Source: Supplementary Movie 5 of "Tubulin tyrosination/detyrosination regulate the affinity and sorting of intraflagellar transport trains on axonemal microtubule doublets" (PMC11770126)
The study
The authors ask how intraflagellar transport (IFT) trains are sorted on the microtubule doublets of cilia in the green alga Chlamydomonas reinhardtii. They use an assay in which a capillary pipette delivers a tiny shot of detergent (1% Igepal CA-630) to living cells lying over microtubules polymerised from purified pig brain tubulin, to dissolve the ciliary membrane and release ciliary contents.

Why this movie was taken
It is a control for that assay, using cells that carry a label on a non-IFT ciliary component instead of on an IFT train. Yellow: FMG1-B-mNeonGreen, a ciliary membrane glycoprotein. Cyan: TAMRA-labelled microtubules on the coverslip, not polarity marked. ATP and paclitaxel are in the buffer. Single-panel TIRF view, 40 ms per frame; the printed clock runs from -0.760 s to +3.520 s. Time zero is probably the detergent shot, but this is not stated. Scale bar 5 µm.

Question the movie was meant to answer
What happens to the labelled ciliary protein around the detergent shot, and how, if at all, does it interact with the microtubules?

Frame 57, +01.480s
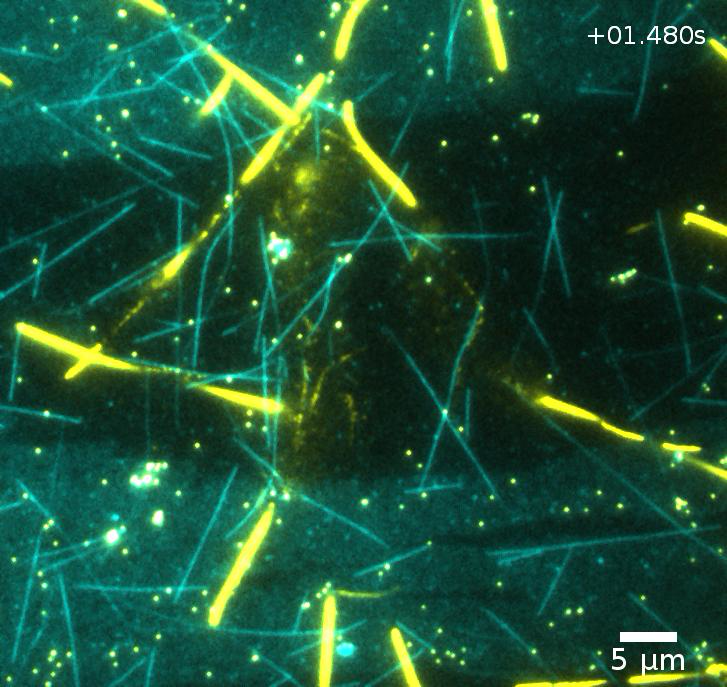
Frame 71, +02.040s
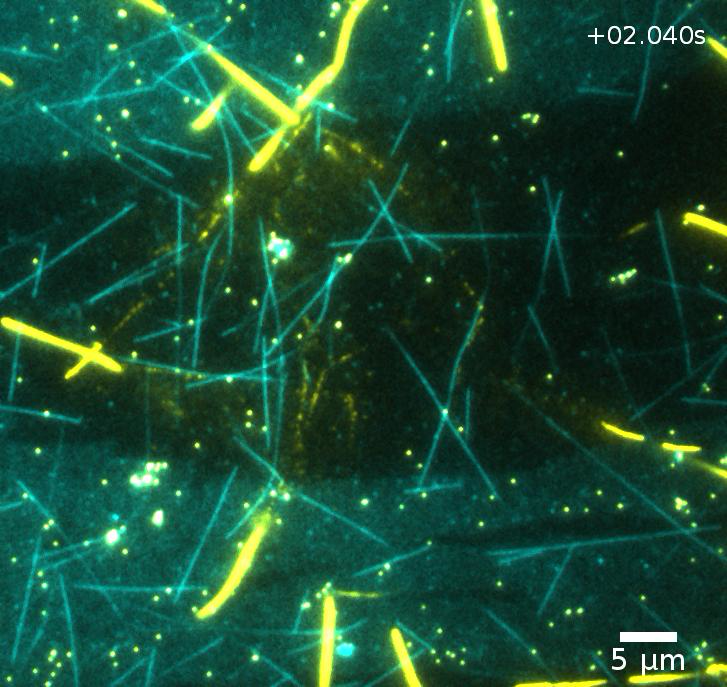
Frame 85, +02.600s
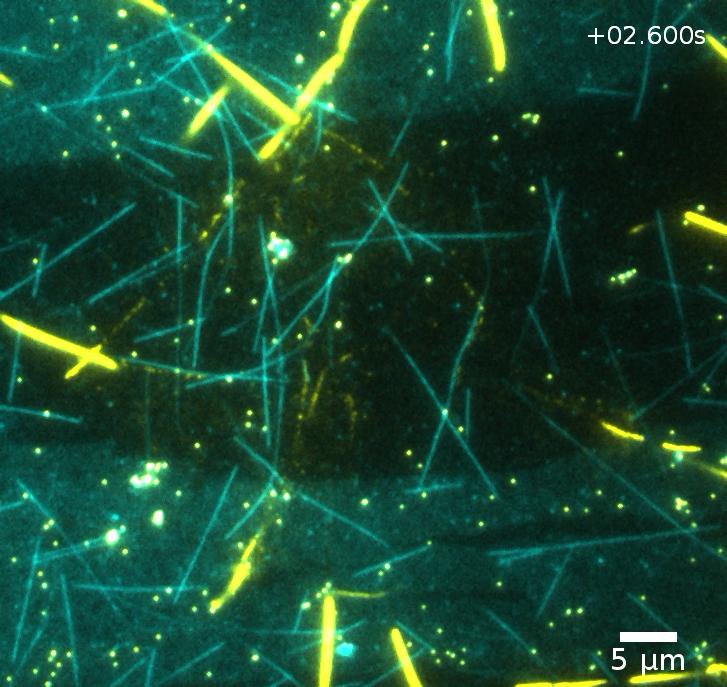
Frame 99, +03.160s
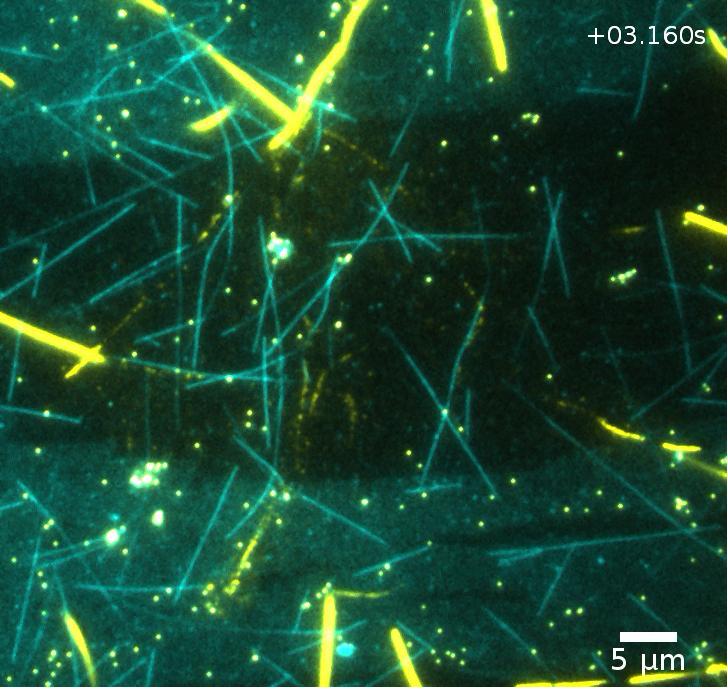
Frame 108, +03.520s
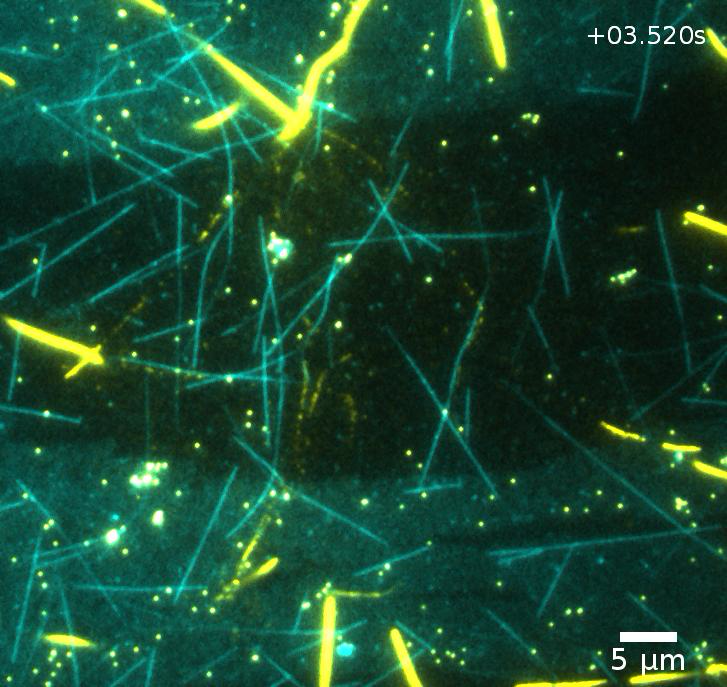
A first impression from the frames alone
Surviving cilia slide away from a dissolved in-line neighbour, as if a tug-of-war had been released. Seen: the inner horizontal cilium collapses between about +1.3 and +1.9 s. Around the end of that collapse the long left cilium starts sliding outward, away from the lost one, at about 2 to 3 µm/s, then stops. The arm at the cluster likewise slides away from the dissolved lower-left line after that line has gone. Known: a gliding Chlamydomonas cell lays its two cilia out in opposite directions, and motors in each pull on glass-anchored FMG1-B. Inference: if the lost and surviving cilia belong to one cell, stripping the membrane from one removes the opposing pull and the other hauls the cell its own way, perhaps faster than steady gliding. The assay would then double as a one-sided unloading experiment on ciliary adhesion motors. Cell bodies are not visible, so the pairing is unproven, and an elastic recoil or the fluid jet could also move the cilia.

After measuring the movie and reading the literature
Algal cell slides when one cilium lets go
In one movie, when detergent strips one cilium of what look like opposed pairs, two intact partners slide several micrometres tip-first and a third shifts slightly, as expected if a gliding alga is pulled by whichever cilium still holds the glass.

A Chlamydomonas cell on glass commonly lays its two cilia out in opposite directions, each able to pull toward its own tip. The first reader saw survivors slide after a neighbour in line dissolved and guessed that a tug-of-war had been released. The tests that would prove the cause (seeing the cell bodies, detergent-free shots, blocking dynein-1b) cannot be run here.

The movement is real. Four in-line candidate pairs lose one cilium first. Two of the four survivors slide clearly, one shifts slightly, one is ambiguous. The left cilium is still until about 1.5 s, then both ends move outward about 2 µm at constant length, starting at 3.3 µm/s and slowing. The cluster arm runs steadily at about 2.5 µm/s for 1.9 s and is still moving when the movie ends. The lower cilium, which the reader did not list, shifts about 1-2 µm as its in-line neighbour collapses, though its waving tip makes this weaker. The right arm creeps before its neighbour is lost and does not support the claim. Cilia at the field edges stay put.

Pairing gains support. In the left pair the base of the dissolving cilium is carried along about 3 µm behind the survivor; in the lower pair the partner's inner end also moves toward the survivor. One cell, hauled by its intact cilium, is the simplest reading. On the left, motion begins within about 0.2 s of collapse onset, while several micrometres of partner label remain.

The motor is inferred. Tip-first travel fits dynein-1b pulling on FMG1-B; one-flagellum cells are known to glide flagellum-first, about 20% faster (PMC3679542). The arm's speed is close to that of retrograde trains in the paper's Fig. 3C. Against this, the left slide decays like recoil, and the arm shows a small step before its partner collapses. Flow is unlikely but not excluded: the lower shift and the other slides begin about a second apart, the rhodamine plume fades quickly, and the microtubule channel shows no jolt, although two bases drop into view together. Balanced pulling beforehand, rather than passive anchoring, is not shown.

No clear repeat appears in five other movies, most of which cannot test it; in Movie 7 one candidate moved only about 0.4 µm at its tip.

The passages and figures checked (Figs 2, 3, 4, S6) do not report the slide. I found no one-sided demembranation test of gliding in print. It is a small, incidental, acute version of the known uniflagellate experiment, useful as an assay idea.

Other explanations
1. Elastic recoil or straightening at the bases. For: fast decaying left slide, small limited lower shift. Against: the arm runs at constant 2.5 µm/s for 1.9 s and about 5 µm. About 20-25% as the whole account.
2. Fluid flow or a later disturbance. For: survivors move roughly away from the first-dissolved region; two remnant bases drop into view at 1.68-1.72 s. Against: slides begin at different times (about 0.5 s lower, 1.6 s others); rhodamine fades within about 0.5 s; the frame-to-frame change in the microtubule channel shows no spike at 1.68 s (6.41 against baseline 6.39 ± 0.22), although glass-bound microtubules are a weak flow sensor. About 10%.
3. Chance gliding. For: the right arm crept before loss. Against: three shifts close to partner loss. About 10%.
4. Label loss mistaken for motion. Excluded for the left cilium; not fully for the arm's early step or the lower inner end.
5. Cilia cut from the cell. Not excluded generally; the partner base trailing the survivor argues against it in the left pair.
6. Drift, splicing, display scaling: excluded.

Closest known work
PMC3679542 (opened, passages), Shih et al. 2013. SAME: surface-held FMG1-B and dynein-1b pull the cell toward the flagellar tip; uniflagellate cells glide unidirectionally toward their flagellum and about 20% faster than biflagellates. DIFFERS / left as new: one cilium is disabled abruptly, and the survivor's response is timed (within about 0.2 s of collapse onset in the left pair).
PMC12021028, PMC7759384 (abstracts only): ciliary coat and adhesion.
Searches in checks found no one-sided demembranation or ablation test of gliding.

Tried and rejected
- Fixed-threshold edge on the first left axis failed; replaced in checks.
- Arm edge in a check locked onto static beads; not used.
- Arm tip tracking failed after about 1.5 s.
- Shifts of a bottom cilium and the top-left end near 1.1 s occur where cilia overlap; I did not count them, and they are not tested further.
- Top-left end also gave -0.9 µm/s at 2.5-3.5 s; the sliding arm crosses it there, so this is unreliable.
- Partner-remnant tracking after about 2.2 s is noise.
- Microtubule-channel test for a shared disturbance found nothing, but is a weak flow sensor.
- Repeat search in five other movies: no clear case.

